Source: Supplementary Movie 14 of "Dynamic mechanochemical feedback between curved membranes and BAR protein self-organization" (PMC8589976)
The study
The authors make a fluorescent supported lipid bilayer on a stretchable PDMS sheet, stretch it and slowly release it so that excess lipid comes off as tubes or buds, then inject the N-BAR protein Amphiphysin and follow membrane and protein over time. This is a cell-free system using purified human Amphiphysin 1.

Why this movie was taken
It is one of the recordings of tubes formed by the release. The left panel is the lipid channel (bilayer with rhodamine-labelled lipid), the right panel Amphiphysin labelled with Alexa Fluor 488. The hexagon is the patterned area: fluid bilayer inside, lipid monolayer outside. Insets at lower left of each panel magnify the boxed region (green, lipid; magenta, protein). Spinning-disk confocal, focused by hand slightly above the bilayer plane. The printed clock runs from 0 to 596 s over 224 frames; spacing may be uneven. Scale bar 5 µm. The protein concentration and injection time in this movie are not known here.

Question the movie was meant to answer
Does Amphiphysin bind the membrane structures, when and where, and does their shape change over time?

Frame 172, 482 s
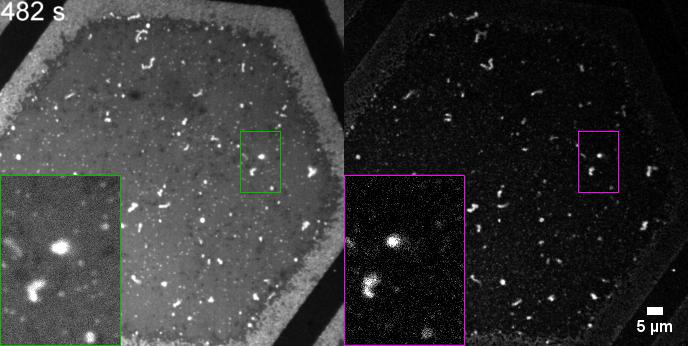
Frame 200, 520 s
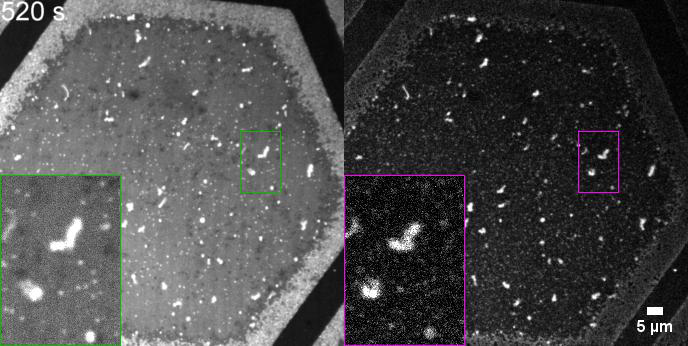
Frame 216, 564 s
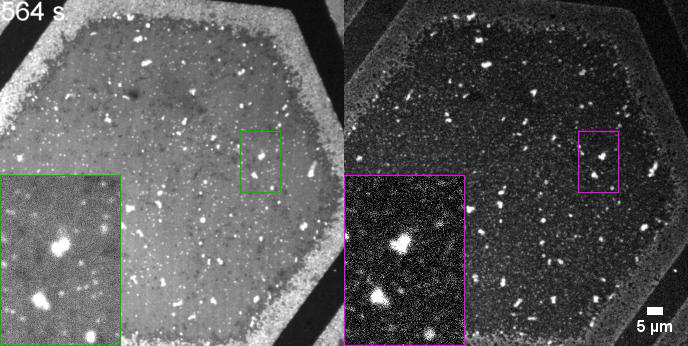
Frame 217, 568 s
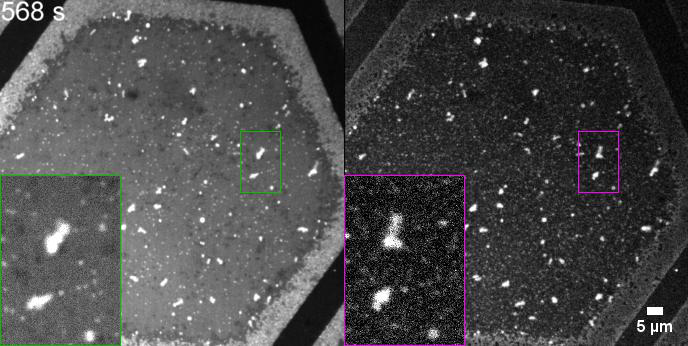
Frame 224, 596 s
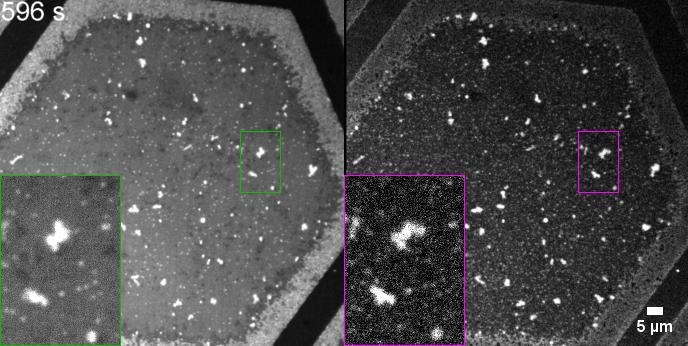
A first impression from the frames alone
A bud that stays round for most of the movie becomes rod-shaped at the end, against the general trend to compaction. Seen: this spot is round in nearly every sampled frame from 0 to 504 s, through many focus changes. It looks slightly elongated from about 516 s, returns to rounder forms, and is a clear oblique rod at 568 s and, in both lipid and protein channels, at 596 s. Meanwhile most tubes become short and lumpy. Inference: Amphiphysin may be starting to draw a tube from a spherical template, so a bud and a tube could converge on similar lobed or rod shapes from opposite sides. Established: at high coverage Amphiphysin converts membrane into narrow tubes. A previously upright short tube that tilts over, or drifting material landing there, is also possible.

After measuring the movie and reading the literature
Round membrane bud becomes a short rod
One lipid bud that stayed round for about 510 seconds while collecting the curvature protein Amphiphysin then lengthened into a short rod, a response the source paper already reports; only its evenly two-ended outline differs from the usual head-and-tail shape, and that rests on this single bud.

Two checks came out against or beyond reach of the more novel reading. A head-dominance test failed to separate this bud from ordinary neck-type buds, and its origin, neck and enclosed volume cannot be measured without a z-stack and unsaturated lipid data.

The event itself is real. One stationary bud near the left edge has a lipid aspect ratio of 1.10 in frames 186-195, jumps to 1.56 at frame 196, about 512 s, and reaches 4.1 and about 5 um at the last frame. The protein channel, recorded separately and not saturated, follows the same course. The change is not one-way: several later frames look nearly round again. A similar bud stays round in those frames, so focus is not the cause. No object arrives, although lipid saturation makes the mass test weak.

Protein rose on the bud for over 100 s before the change. Round buds elongate in 4 of 4 Amphiphysin movies opened, one of them the continuation of this field, while 4 of 4 interior buds stay round without protein. Protein-driven reshaping is the best explanation; for this single bud the cause is inferred from timing and those comparisons. Not every round spot responds: 3 of 8 here early, a fourth later, and 4 of 16 in Movie 9 for much of the late period.

This is largely the paper's own result. It states that buds elongate under Amphiphysin, shows it in Figs 1c and 3a, and cites this very movie for the collapse of tubes. The contrast the reader drew is two published behaviours side by side.

What may differ is the outline. Published buds and two large comparison buds grow a tail while a head persists. This one first lengthened almost symmetrically: half-area asymmetry 0.05 in lipid and 0.07 in protein, against 0.19-0.28 in the other two. Cornered and forked outlines are visible at frames 216, 220 and 223. But this asymmetry test was chosen after the head-dominance test had failed, frames of one object are not independent, and asymmetry rose to 0.16 in the continuation. It is 1 of 3 large buds. It also changed about 180 s before the other large bud in the field with no more protein on it, which is unexplained.

A fair verdict is a published response with modest variation in shape and timing. Scoring onset shape in every large bud of the raw stacks, with z-sections, would settle whether a second route exists.

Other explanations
Causes of the shape change:
1. An upright short tube that tilts (about 5%). For: slightly less round in frames 1-50, and it would look round from above. Against: aspect about 1.1 for hundreds of frames while free tubes swing between frames.
2. A second object landing or fusing (about 3%). For: saturation weakens the mass test. Against: nothing approaches and protein shows no step.
3. Focus or display artefact (under 2%): excluded by the neighbouring bud and by both channels.

Route, given protein-driven reshaping:
A. Ordinary neck elongation, poorly resolved (about 60%). For: share of area in the largest inscribed disc is 0.86 just after onset, the same as 0.85 in the neck-type bud and 0.79 in Movie 15, and the inscribed radius does not shrink. Against: low end-to-end asymmetry.
B. A collapsed tube or vesicle cluster that opens out (about 15%). Already round at 0 s, so its origin is not visible.
C. Whole-body deformation (about 25%). For: half-area asymmetry 0.05 in lipid and 0.07 in protein, against 0.21 and 0.19 in bud (202,220) and 0.28 and 0.23 in Movie 15; forked or cornered outlines by eye. Against: a check, and asymmetry rises to 0.16 in Movie 10 frames 1-21.

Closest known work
PMC8589976 (source, opened) is the nearest: same protein, membrane and apparently same field, with bud-to-tube elongation reported. All that is left as new is a possible difference in outline: near-symmetric rod in 1 bud instead of head and tail.
PMC4750063 (Noguchi 2016, passages opened): simulated banana-shaped rods turn a small vesicle as a whole into an elliptic disk without outward tubes. Similar whole-body deformation; differs in scale and in being a simulation.
PMC10276845 (starfish polymersomes 2023, passages opened): armed vesicles from volume loss plus polymer insertion. Similar outlines; no BAR protein, no substrate. It cites starfish lipid vesicles (Wintz 1996), not opened.
PMC12550850 (abstract only): deflated adhered vesicles.
Six searches of open papers found no Amphiphysin case of a substrate-attached bud becoming lobed; that is a limited search.

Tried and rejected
Came out against the novel route: head dominance (largest inscribed disc share) does not separate this bud (0.86) from neck-type buds (0.85, 0.79), and the inscribed radius stays 2.83 px before and after. My first version said no round head survived; that is withdrawn as a measured claim.
Came out for it: end asymmetry, both channels, p below 0.001 on half-area. This test was chosen after the first failed, frames of one object are not independent, and it compares 1 bud with 2.
Not usable: protein shape of this bud in Movie 10 (solidity 0.39) is contaminated, probably by the inset border.
Rejected: focus, repeated frames, display scaling, higher protein load as cause of early onset. A strict screen found only two large round buds here, so frequency is unknown. Control excursions at (245,96) and (48,213) sit beside bright neighbours. Elongation rate was not compared because the 9.8 to 15.8 px jump in one 4 s interval may be unfolding.
Cannot be run: z-stack, unsaturated lipid mass, neck width, enclosed volume.

